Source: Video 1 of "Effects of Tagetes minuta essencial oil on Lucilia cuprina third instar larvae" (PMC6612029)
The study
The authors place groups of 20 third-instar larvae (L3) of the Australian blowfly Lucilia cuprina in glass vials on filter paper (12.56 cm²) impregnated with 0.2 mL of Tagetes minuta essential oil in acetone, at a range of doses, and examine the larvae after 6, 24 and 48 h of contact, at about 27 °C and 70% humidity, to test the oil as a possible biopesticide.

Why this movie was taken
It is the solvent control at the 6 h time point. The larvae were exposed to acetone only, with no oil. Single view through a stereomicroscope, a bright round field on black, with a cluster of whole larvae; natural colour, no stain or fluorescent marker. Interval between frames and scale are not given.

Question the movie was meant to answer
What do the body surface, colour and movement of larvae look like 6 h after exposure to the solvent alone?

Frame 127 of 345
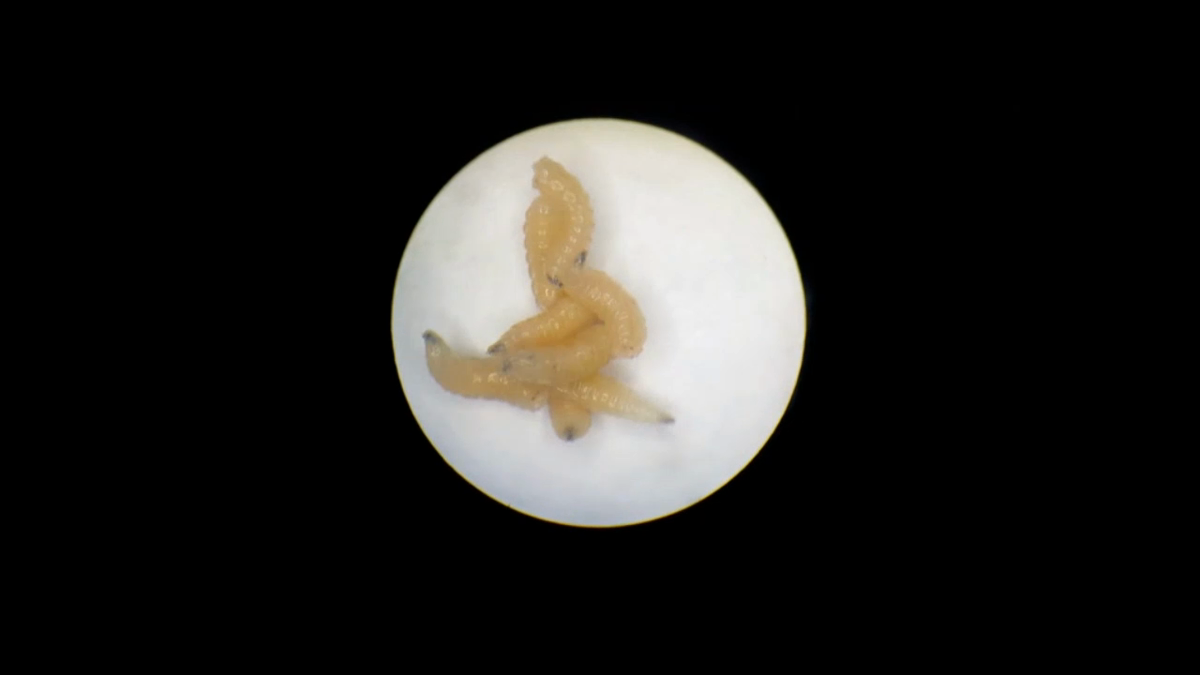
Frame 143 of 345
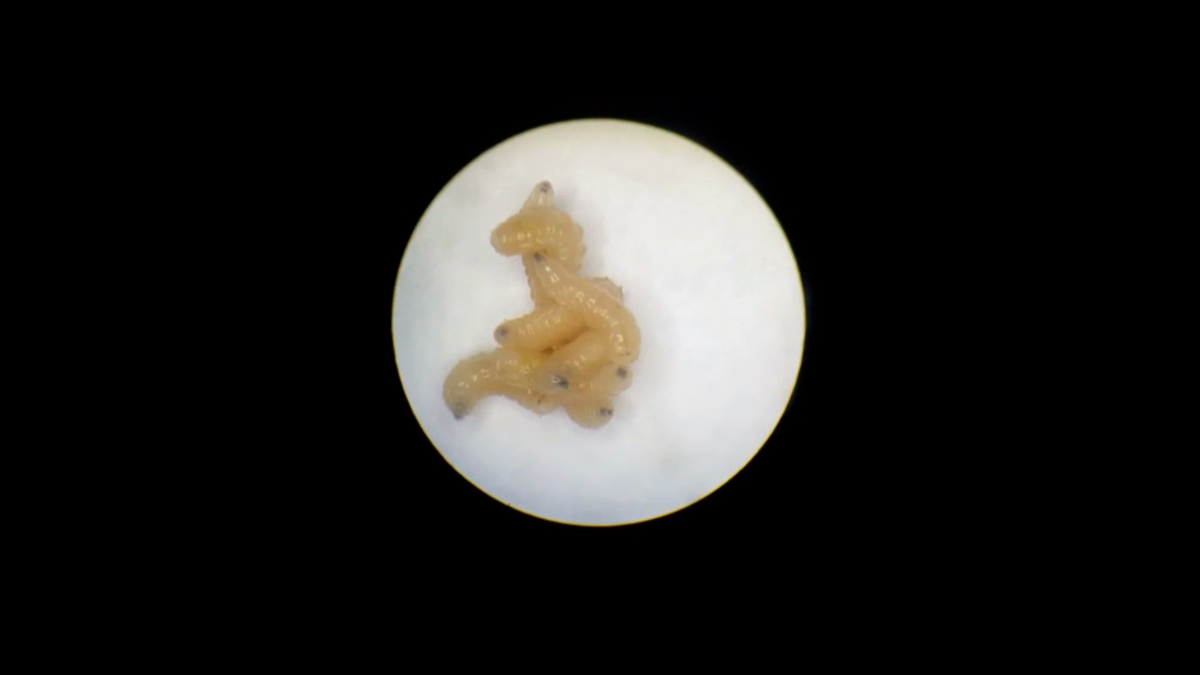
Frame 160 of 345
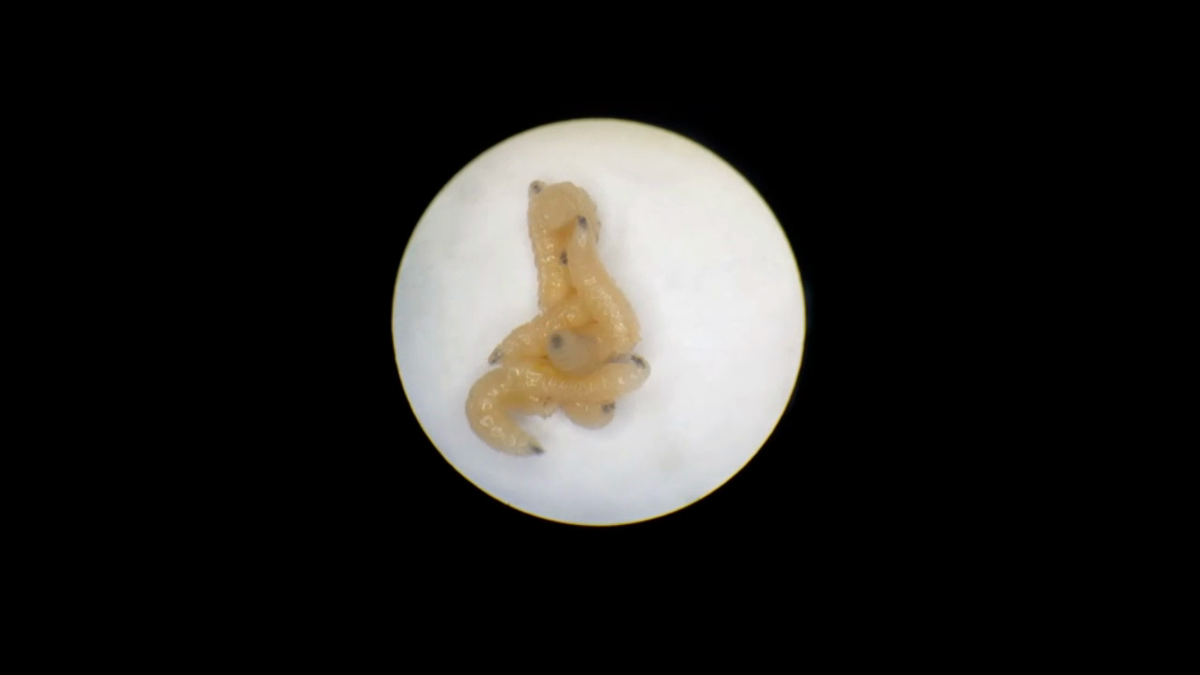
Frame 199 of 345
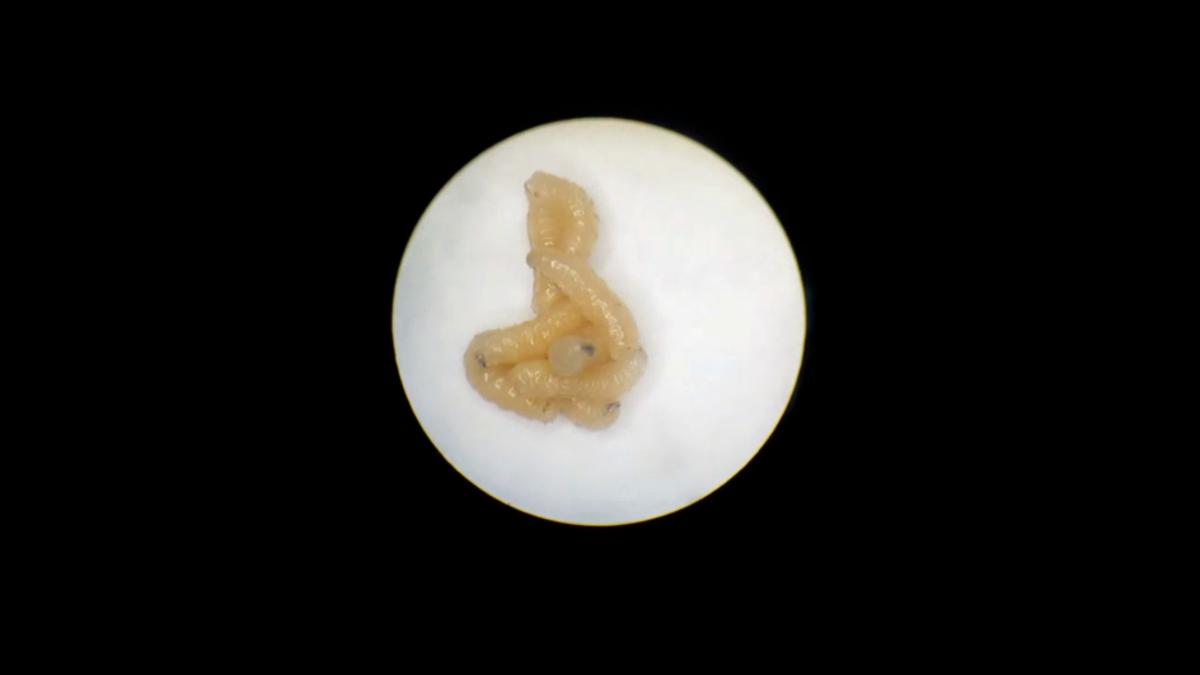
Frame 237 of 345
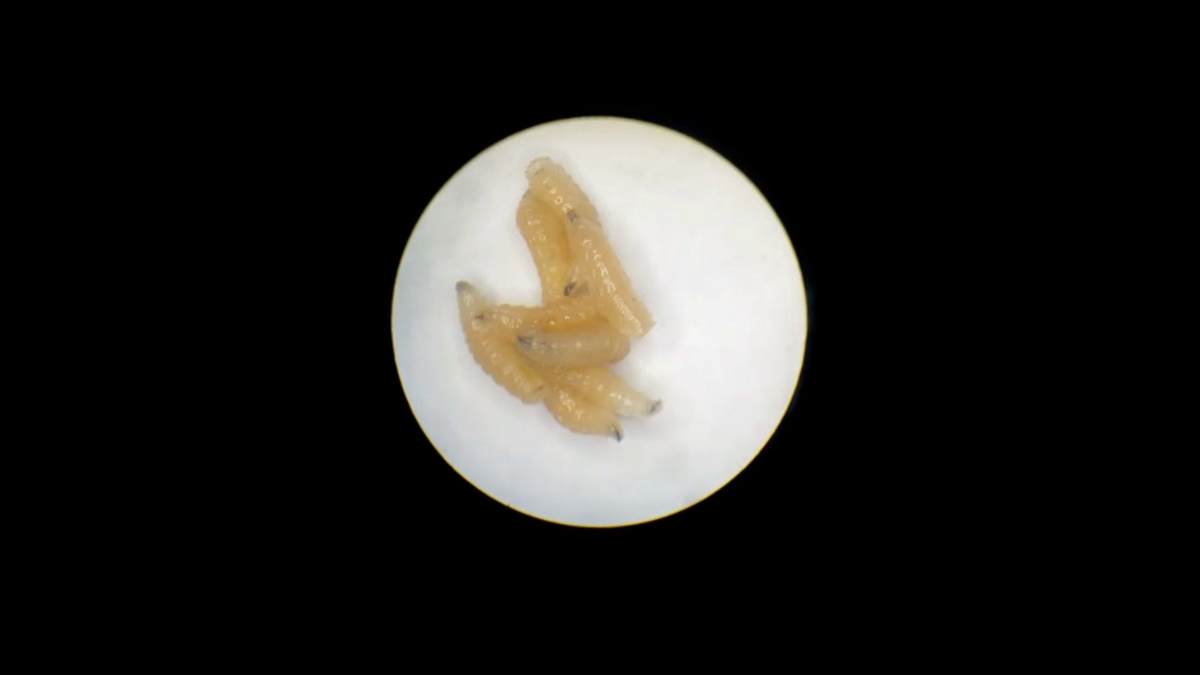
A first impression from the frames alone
Two touching larvae look phase-locked over several extension cycles, and a third may join. Seen: the yellow-patched larva is long at about 128, 158, 187 and 217, when the middle larva lies on the opposite side. It is shorter or has its mouthparts withdrawn near 138, 168, 197 and 227, when the middle larva is a bulb. The crosswise larva also has a pointed tip near 128, 158, 187 and 217, and is blunt at 138-148 and 177, though its other frames fit less well. The notes treat the joint withdrawal at 130-138 as a single event and the later match as partial. It may instead be one beat of a repeating coupled cycle. Inference: touch or pressure between bodies could entrain the rhythms. Similar natural periods or a shared vibration remain possible.

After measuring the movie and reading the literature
Two touching maggots keep in step briefly
In one movie, one pair of overlapping blowfly maggots stretched and pulled back almost together for five cycles, but a third maggot did not keep step, and the clip cannot show whether one maggot paces the other or two similar rhythms simply coincided.

The tests that would show coupling either came out against it or could not be run. Time-shifted traces match as well as the real ones, the in-step period has no usable hold-out after frame 250, and no pair was separated or disturbed. What remains is a description: 1 of 15 pairs, in one movie, for five cycles.

Maggots in a knot do not travel; they thrust the head end out and pull it back. I marked the mouthparts of the middle larva (M), the right-pointing larva beneath it (R) and the crosswise larva (C), and checked the marks by overlay. M and R point opposite ways. M was fully extended at frames 98, 122, 153, 182 and 211, R at 101, 127, 154, 183 and 213. Five peaks differ by 1 to 5 frames and six troughs by 2 to 5, with no steady drift. R's snout visibly lengthens and withdraws.

The proposed third member fails. C has uneven intervals and slips through nearly a whole cycle against M. That also argues against a shared vibration, as does the nearly still field edge.

For the pair, coupling stays undecided. Two regular rhythms of one period hold phase without help. Resampling each larva's own cycle lengths gave drift this small in 16% of runs for peaks and 19% for troughs, and agreement this close to zero phase in 12% and 2%, with no allowance for choosing the pair afterwards. Long cycles in one were not consistently mirrored in the other.

In favour, M-R had the highest phase-locking value of the 15 pairs, 0.96, and none of the four other tracked larvae had a steady 28-frame beat. Against its being special, other pairs reached 0.67 to 0.85 by the same measure, on irregular and partly short tracks. Two larvae in mmc4 were irregular too. After frame 250 M's intervals become 23, 27 and 17 frames.

Five other movies were opened. mmc7 replays three of them, mmc5 was only sampled coarsely, and I found no comparable pair in mmc2, mmc3 or mmc4. The source paper says only "normal motility". The nearest work, PMC12003498, measures synchrony between pairs of fly larvae in feeding clusters; related Drosophila work attributes it to vision. The only new part here is the setting: blowfly larvae, head to tail, off food. Longer recordings of pairs touching, then separated, tracked blind, would settle it.

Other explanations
1. Contact coupling by push, drag or touch (about 30%). For: bodies overlap throughout; opposite-pointing strokes coincide; offsets within 5 frames; best of 15 pairs. Against: surrogates above; other larvae pressed in the same knot, including C, do not lock; no disturbance and recovery seen.
2. Visual coordination as in Drosophila feeding clusters (about 4%). For: known there. Against: no food, heads point opposite ways.
3. Shared vibration or stage motion (about 2%). Against: C slips against M and the field edge is nearly still.
4. Tracking bias or passive carrying of one head by the other (about 4%). For: unblinded seeds, hidden heads. Against: R's snout visibly lengthens and its mouthparts withdraw.

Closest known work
Nearest: PMC12003498 (opened, passages). Larvae of several fly species form feeding clusters, and synchrony between pairs is measured from 24 Hz video. Same: pairwise synchrony among crowded fly larvae. Differs: aligned larvae digging in semi-liquid food; no Lucilia larvae in the passages read. Left as new: only that one antiparallel pair of L. cuprina larvae off food shows similar in-step motion for five cycles.
PMC7392940 (opened, passages): Drosophila cluster members coordinate digging with immediate neighbours by visual cues. Differs: food, vision.
PMC4980675 (opened, passages): Drosophila larvae pause 1-2 s on collision and scan what they touch. Same: contact alters movement. Differs: no rhythm locking in the passages read.
PMC5809460 (not opened, abstract): blowfly larvae prefer ground marked by other larvae.

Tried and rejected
C as a third member: rejected by phase slip.
Time-shift surrogates: came out against coupling.
All-pairs control: M-R highest of 15, but several others reach 0.67-0.85.
Hold-out after frame 250: M's intervals become 23, 27 and 17 frames in a knot that is itself moving; R lies beside another larva and could not be followed cleanly, so M-R could not be retested.
Simulated independent oscillators with 1-4 frame jitter and equal mean periods pass PLV 0.9 in 8-93% of runs.
Camera drift and duplicate frames: not the cause.
Automatic length of the isolated mmc4 larva: too noisy, failed before frame 62.
Not runnable from these files: separating the pair, an isolated-stage recording, a blind second tracker.

